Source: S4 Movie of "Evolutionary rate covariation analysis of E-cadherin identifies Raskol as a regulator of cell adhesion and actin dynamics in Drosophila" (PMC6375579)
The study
The authors look for genes whose evolutionary history resembles that of Drosophila E-cadherin, then reduce them by RNAi in border cells. These are a group of 6-8 follicle cells that leave the anterior end of the epithelium in the fly egg chamber and migrate together, around a pair of central polar cells, towards the oocyte.

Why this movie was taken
It is one of several live films examining one candidate, CG42684 (raskol), which encodes a putative GTPase activating protein. A dissected, cultured egg chamber expresses raskol RNAi and lifeact-GFP (labels F-actin; shown in grey) under the border cell driver slbo-GAL4. Confocal stacks of 20 µm (1 µm steps) were taken every 2 min; the file has 16 frames. Single panel, with no printed clock or scale bar. How the stacks were projected and which way the egg chamber is oriented are not stated for this movie.

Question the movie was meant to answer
With raskol reduced, how do the labelled border cells behave over time, in position, shape, actin signal and arrangement relative to one another?

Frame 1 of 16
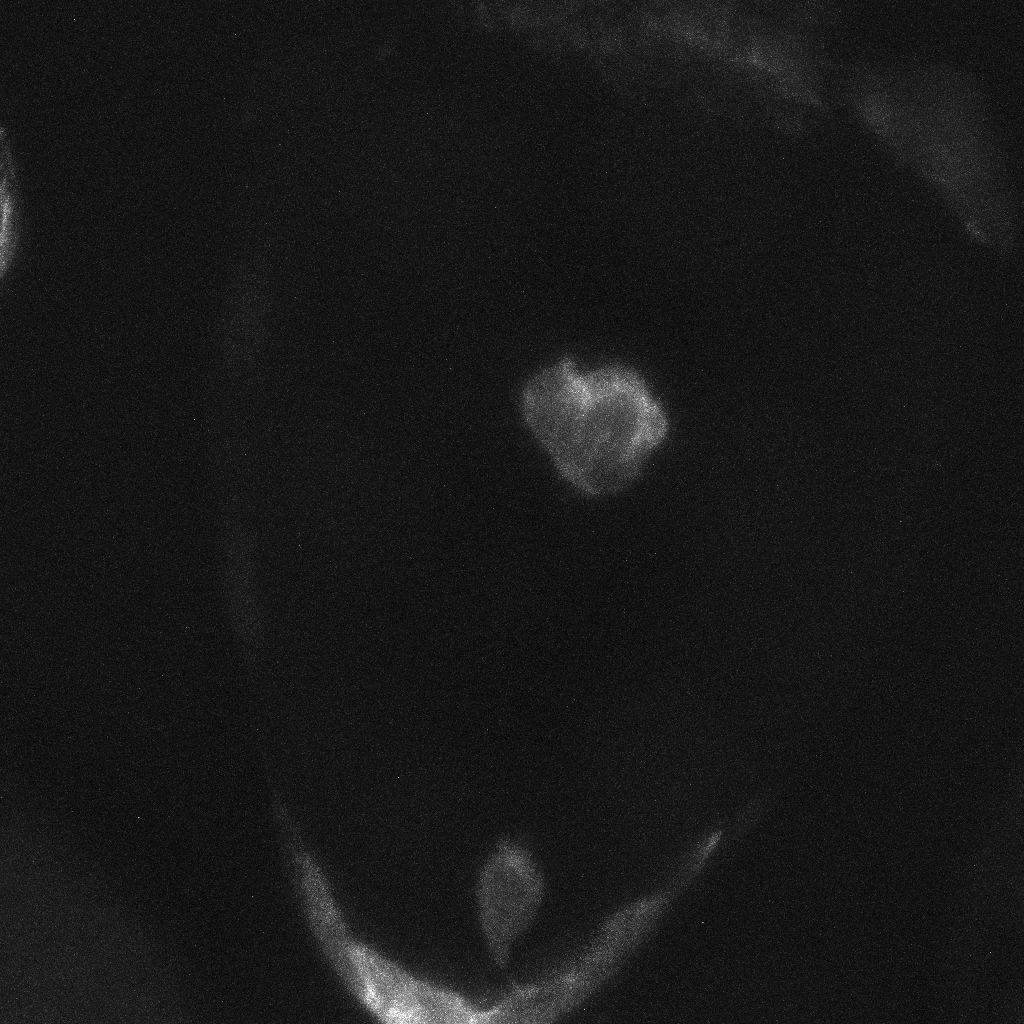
Border cells are epithelial cells that delaminate from the anterior follicle epithelium, surround two non-motile polar cells, and squeeze between the nurse cells to reach the oocyte. In normal clusters, guidance receptors that read oocyte-derived ligands bias Rac-driven actin protrusion to the front, while E-cadherin grips the nurse cells, holds the cluster together and helps keep one leading direction. Raskol is a putative GTPase activating protein, so losing it could leave a small GTPase overactive and disturb protrusion or cohesion; the film tests this in living cells through lifeact-GFP, which reports F-actin only where slbo-GAL4 is active.

Here the border cells have already left the epithelium. The anterior tip is probably the strongly labelled, V-shaped cap of follicle cells, and the labelled band at the opposite end is probably follicle cells near the oocyte. Between them, among unlabelled nurse cells, sits a compact, lobed cluster. Its F-actin is uneven: strongest in the cleft between the two oocyte-facing lobes and in a crescent around one lobe, weak along the rear. A short point rises from the cleft, but there is no long leading protrusion. Well behind it, a separate teardrop-shaped body, probably a single border cell, tapers back toward the anterior epithelium, as if incompletely detached or left behind. One frame cannot show whether it split from the cluster or never joined, nor whether RNAi caused this.

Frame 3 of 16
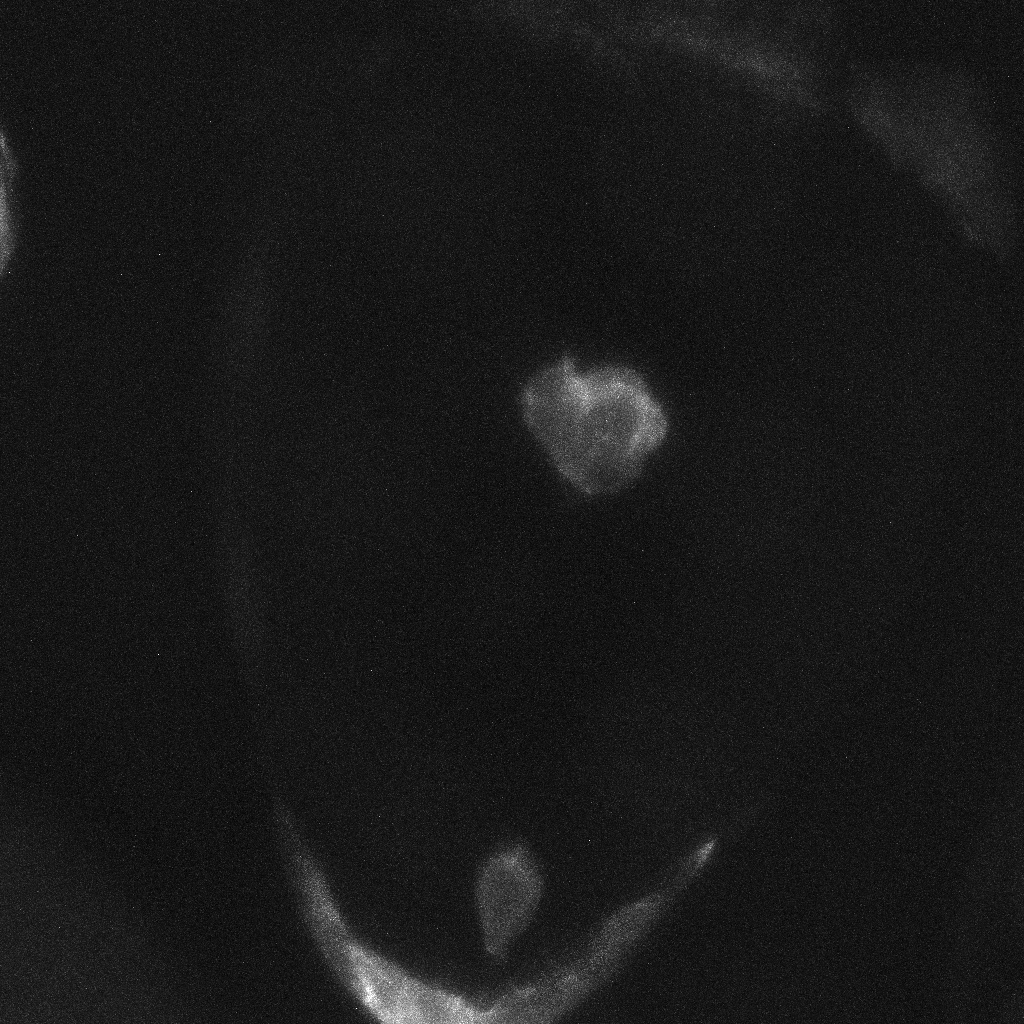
The border cell cluster stays put over these four minutes. Its lobes, its F-actin-rich cleft and crescent, and its spacing from the anterior epithelium are almost unchanged, and it extends no protrusion beyond the small point already present between its lobes. Efficiently migrating clusters average about 0.6 micron per minute, while tightly packed groups without large protrusions go more slowly [PMC9556596]. A shift of two or three microns might be expected, but this interval is too short to blame the RNAi.

The trailing cell is more active. Its rear tail shortens and swings slightly, widening the gap to the epithelium, while a small F-actin-rich nub appears at its front, clearest at the midpoint. Probably actomyosin contraction is pulling in the tail as adhesion to the epithelium weakens, while the front probes between nurse cells. The cell body has not advanced, so this is reshaping rather than migration. The cell now looks separate in this view, though a thin or out-of-plane tether could persist.

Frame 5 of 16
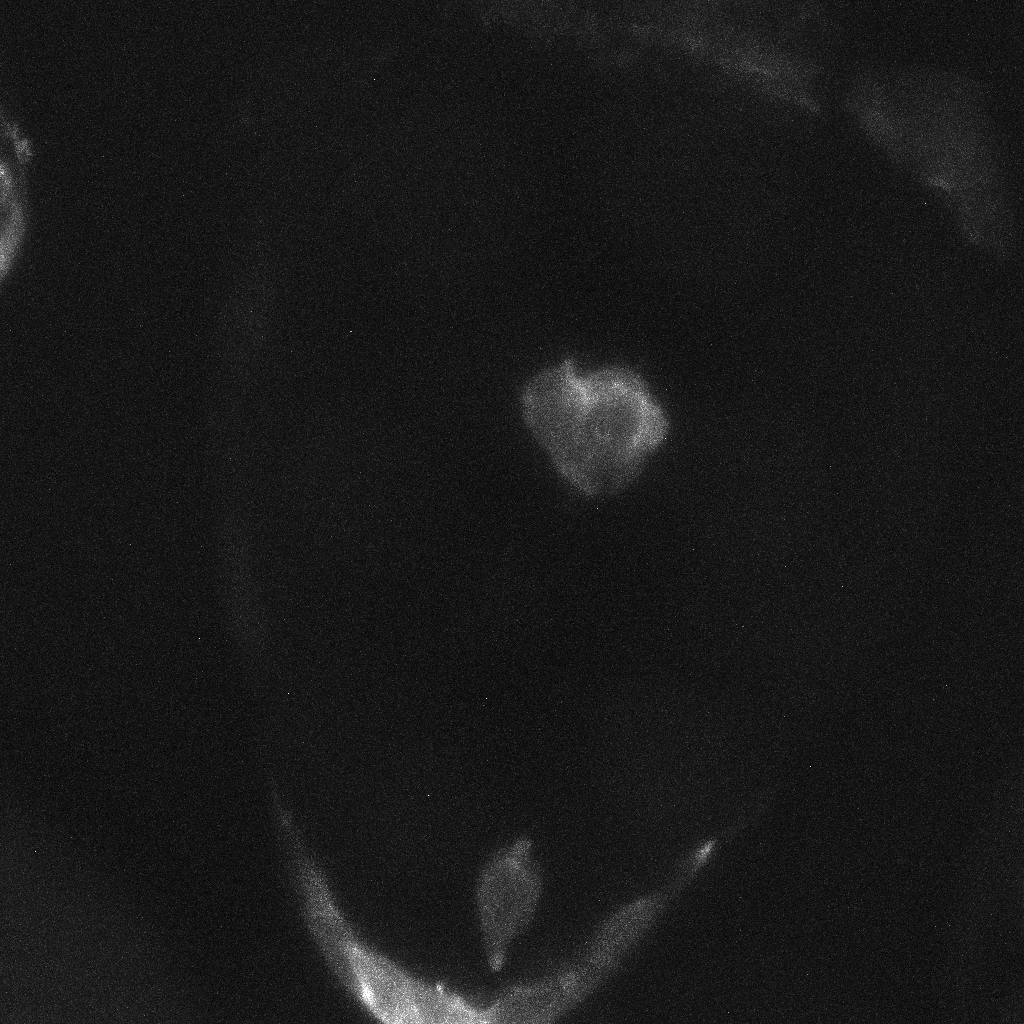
The trailing cell now stretches at both ends while its body stays where it was. The small nub at its front has sharpened into a short F-actin-rich point, mostly during the last two minutes, and its tail has lengthened back toward the anterior epithelium, ending in a small actin-rich tip. This weakens my earlier reading that the tail was letting go for good: the cell is probably extending and retracting without a settled front and rear. Stretching by a thin tether is also possible, though none is visible. A tiny actin-rich spike has appeared on the follicle cells near the tail, but no contact is seen.

The border cell cluster keeps its position, lobes and uneven F-actin pattern, so its pause now spans about eight minutes. That is still compatible with a normal stall. The labelled tissue entering beside the egg chamber lies outside it, probably a neighbouring chamber drifting, and is not migration.

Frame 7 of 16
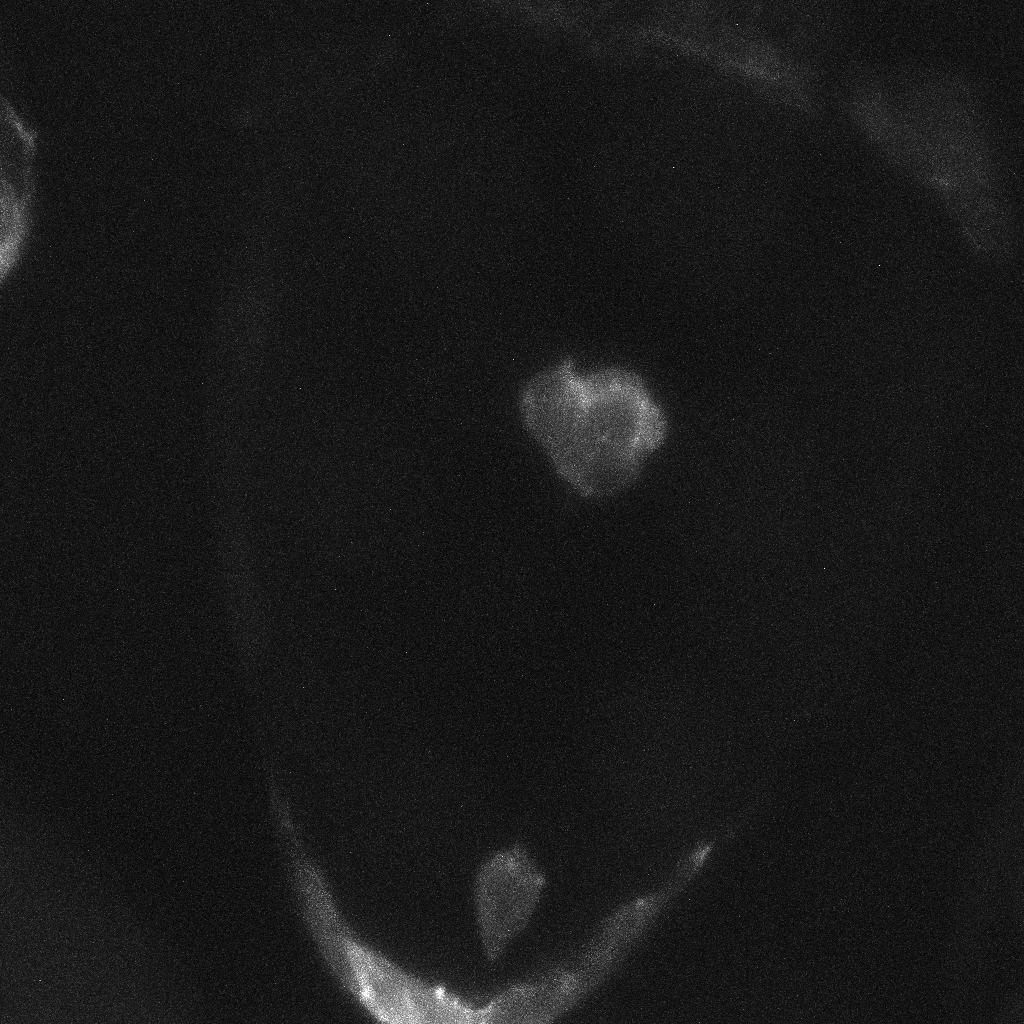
The trailing cell withdraws both of the extensions it made earlier and starts a new one in a different place. Its F-actin-rich front point is pulled back within the first two minutes, leaving a blunt front. By the end a small actin-rich bump sits on the side of the cell, facing the lateral follicle epithelium rather than the cluster. The tail shortens; the actin-rich spot at its tip is at first still compact and strong, then is lost in the last two minutes. This supports the idea of short-lived protrusions without a settled front: Rac-driven actin assembly is probably switching sites, and nothing grips the nurse cells firmly enough to pull the body forward. The simultaneous retreat of both ends makes stretching by a tether less likely.

The border cell cluster still does not advance, now for about twelve minutes. It keeps its lobes, its F-actin-rich cleft and crescent and the same small point between lobes, so its cells remain cohesive but make no long leading protrusion. A normal pause, poor culture health and loss of Raskol all remain possible.

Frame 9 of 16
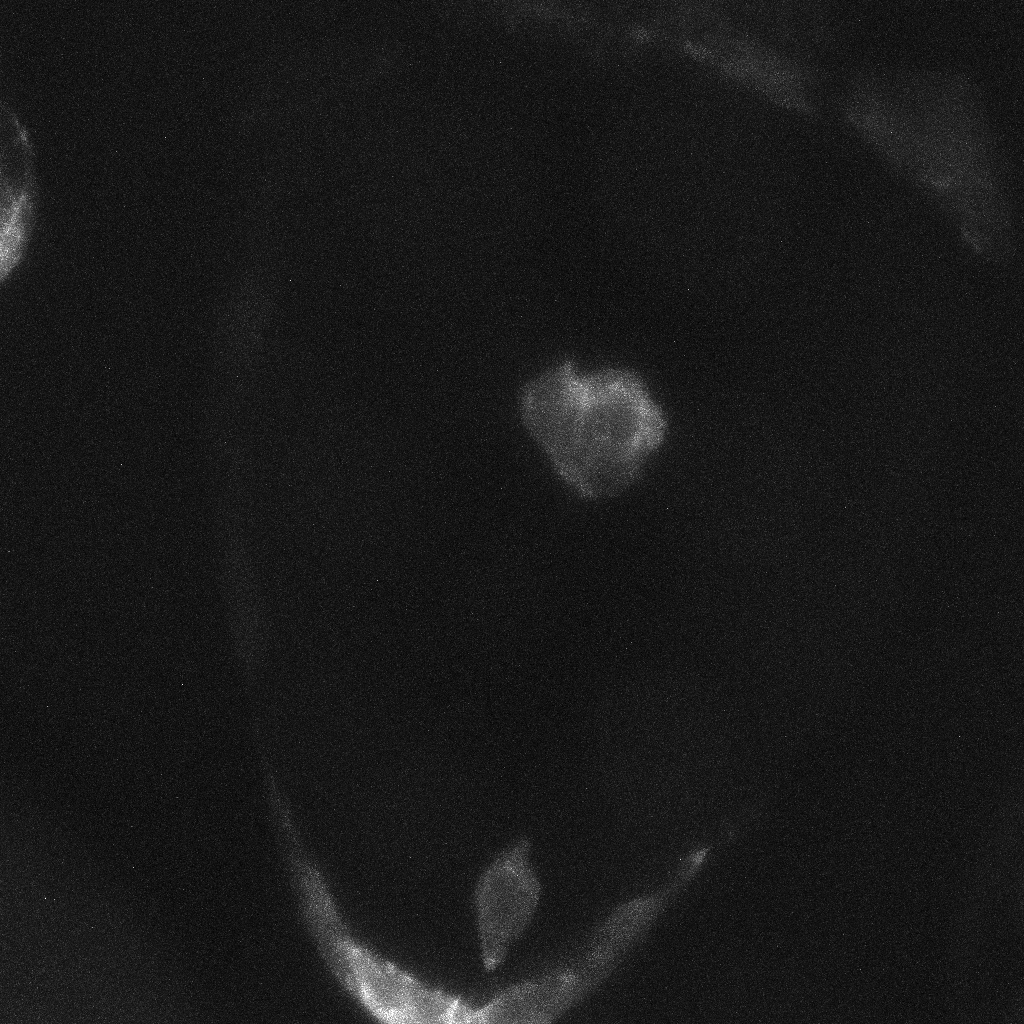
The trailing cell goes through another round of extending at both ends, yet its body gains no ground and slips slightly back toward the anterior epithelium, by a few percent of its length. It keeps remaking protrusions but gets no forward traction. The side bump is largely reabsorbed within two minutes. The tail lengthens toward the anterior epithelium over the whole interval and regains an F-actin-rich tip, while a narrow front point forms only in the last two minutes, again on the oocyte-facing side.

The cell had a similar outline eight minutes into the film, before both ends pulled back. Repeated actin assembly and actomyosin retraction, with adhesion too weak or too balanced to favour the front, probably explains this. I earlier took the joint retreat as evidence against a tether, but relaxing tension could also shorten both ends, and the backward slip would suit a pull from the tail, so a tether remains open.

The border cell cluster has now held its position and lobes for about sixteen minutes. Its cells stay together and send out no long leading protrusion, but a cause still cannot be assigned.

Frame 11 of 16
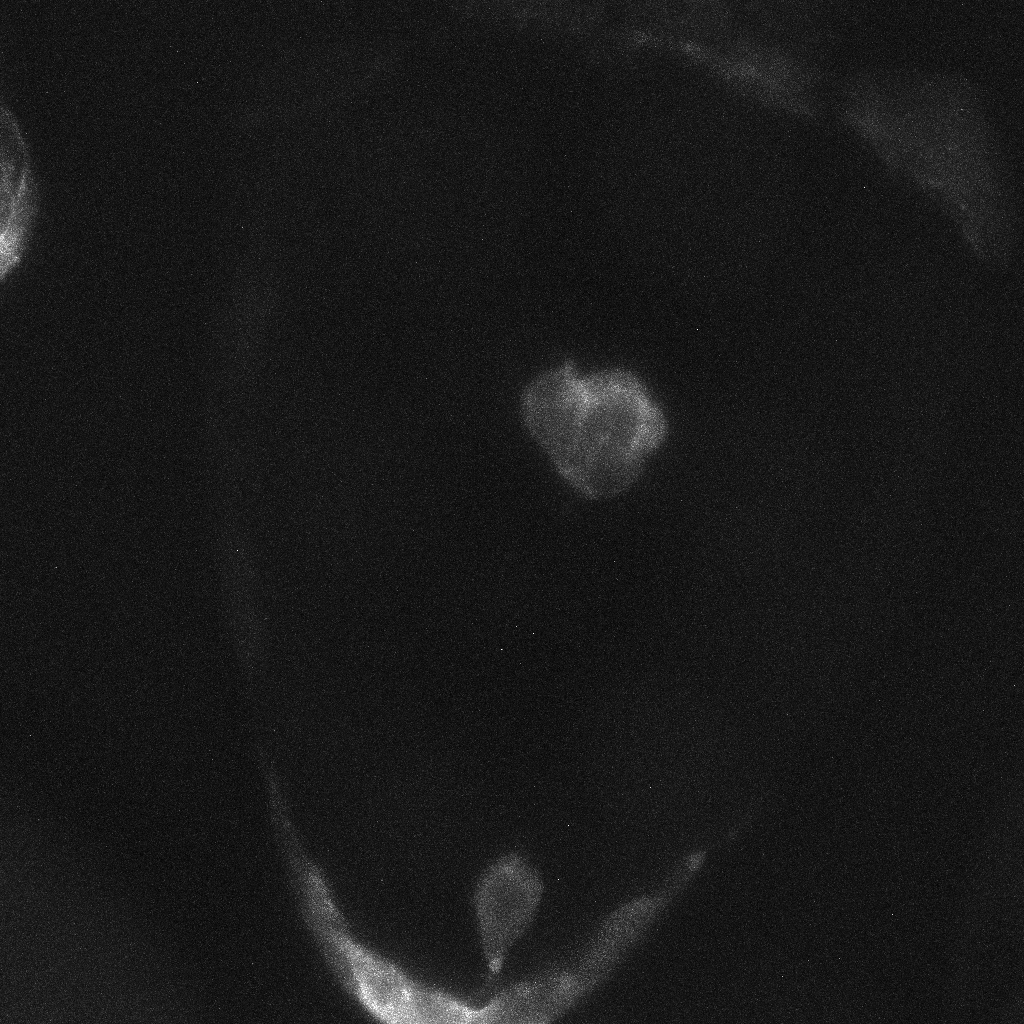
The trailing cell pulls in its front and slips a little farther back toward the anterior epithelium, while its tail stays extended. Its two ends can therefore act independently. Within two minutes the narrow oocyte-facing point collapses into a blunt, F-actin-rich cap. Over the next two, that cap loses its extra actin and rounds off, as expected if actomyosin retracts the protrusion and its filaments then disassemble. The tail narrows but still reaches toward the anterior epithelium, with a persistent F-actin-rich spot at its tip. By the end a faint strand of signal spans the gap from that tip to the epithelium. The spot may therefore be an adhesion or the root of a thin tether, and a pull from the rear could explain the slip, though overlap in depth could mimic contact.

At one lateral border of the labelled anterior follicle cells, an F-actin-rich edge that was strong ten minutes into the film has lost about half its excess signal and crept toward the anterior tip. The edge is probably disassembling as it draws back, unless the chamber is rolling slightly.

The border cell cluster has now stayed in place for about twenty minutes, cohesive and with the same uneven F-actin pattern. It makes no new leading protrusion, so the stall persists without revealing its cause.

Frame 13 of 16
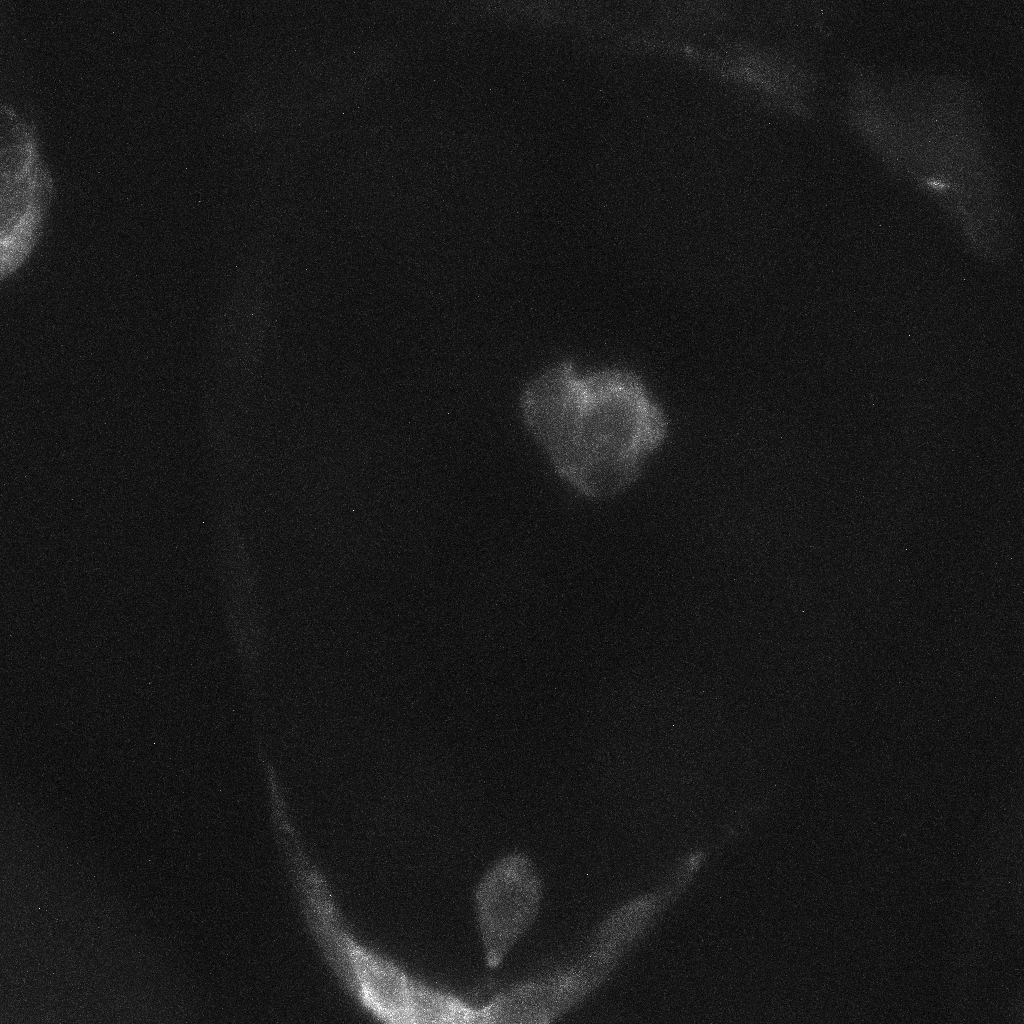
The trailing cell makes another brief attempt at its oocyte-facing end: a small F-actin-rich nub forms within two minutes, then smooths back into a blunt front over the next two. Actin assembly can evidently restart there soon after a collapse, but the protrusion again fails to pull the body forward. The tail shortens slightly, its actin-rich tip dims modestly without disappearing, and the strand toward the epithelium fades. A weakening attachment or ordinary turnover of actin would both look like this.

In the labelled follicle cells near the oocyte, a small F-actin focus appears at the edge facing the nurse cells and strengthens over these four minutes. A weaker spot had flickered near the same place between about 6 and 14 minutes. It could be a local contractile pulse or a junctional actin accumulation. The F-actin pulses described in follicle cells of this age are at the basal, outer surface [PMC4759631], whereas this focus seems to lie on the inner side, so it is probably not one of those.

The border cell cluster remains cohesive and stationary, now for about twenty-four minutes. The trailing cell's and follicle cells' continuing actin changes argue against a general shutdown of the culture, but do not show that loss of Raskol causes the stall.

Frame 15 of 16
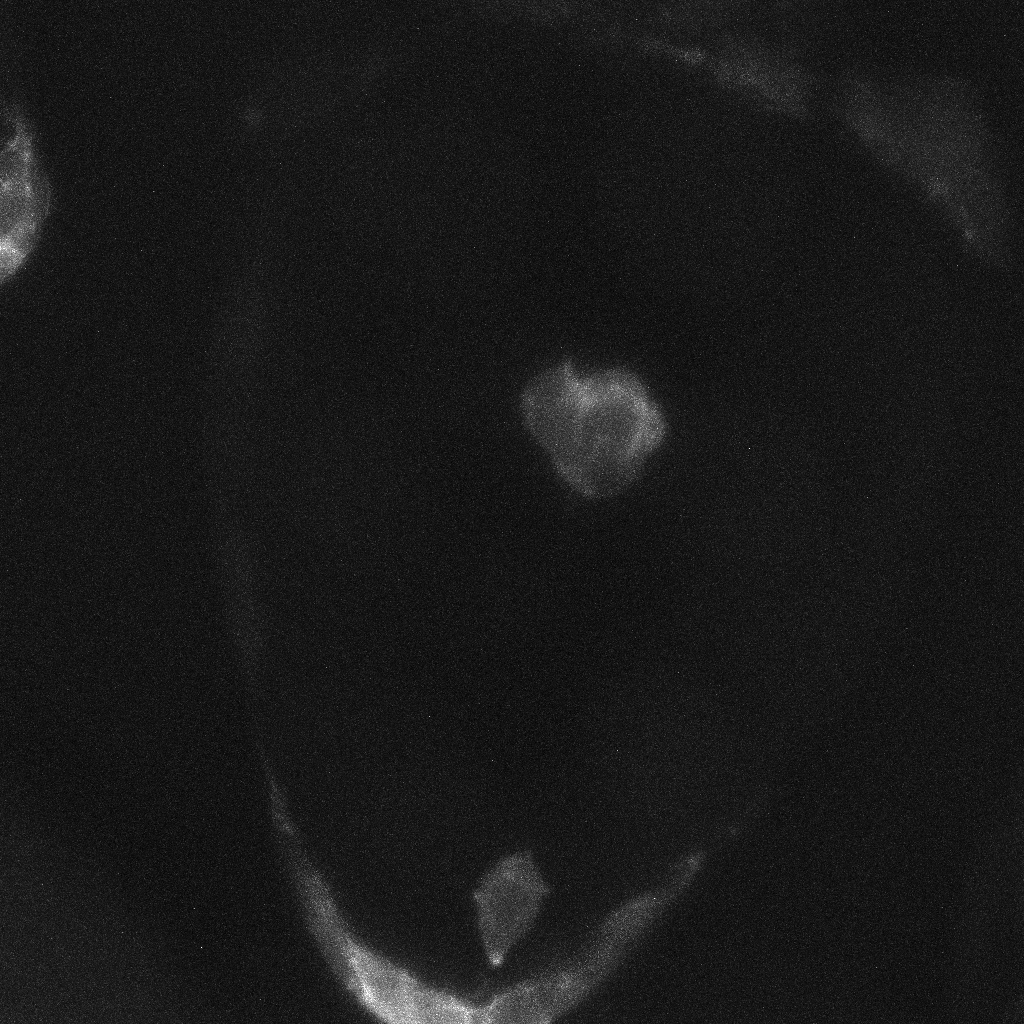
The trailing cell now pushes out in several directions at once instead of mainly along its long axis. Small corners form on both flanks and at its oocyte-facing end, faintly at first and mostly in the last two minutes, turning the smooth teardrop angular. Its tail keeps about the same reach, and the F-actin-rich spot still present at its tip intensifies to its strongest so far. Rac-driven actin assembly probably starts at several sites with none dominating, so the body again gains no ground; cortical contraction between fixed adhesion points could also make such corners.

In the follicle cells near the oocyte, the F-actin focus fades within two minutes and is back near its starting level by four. A rise and fall over roughly eight minutes shows that it is transient rather than a stable junctional accumulation. A contractile pulse would fit, but drift out of focus could contribute.

The border cell cluster has held its position for about twenty-eight minutes, still cohesive and without a long leading protrusion. That is a long pause, but this chamber alone cannot attribute it to loss of Raskol.

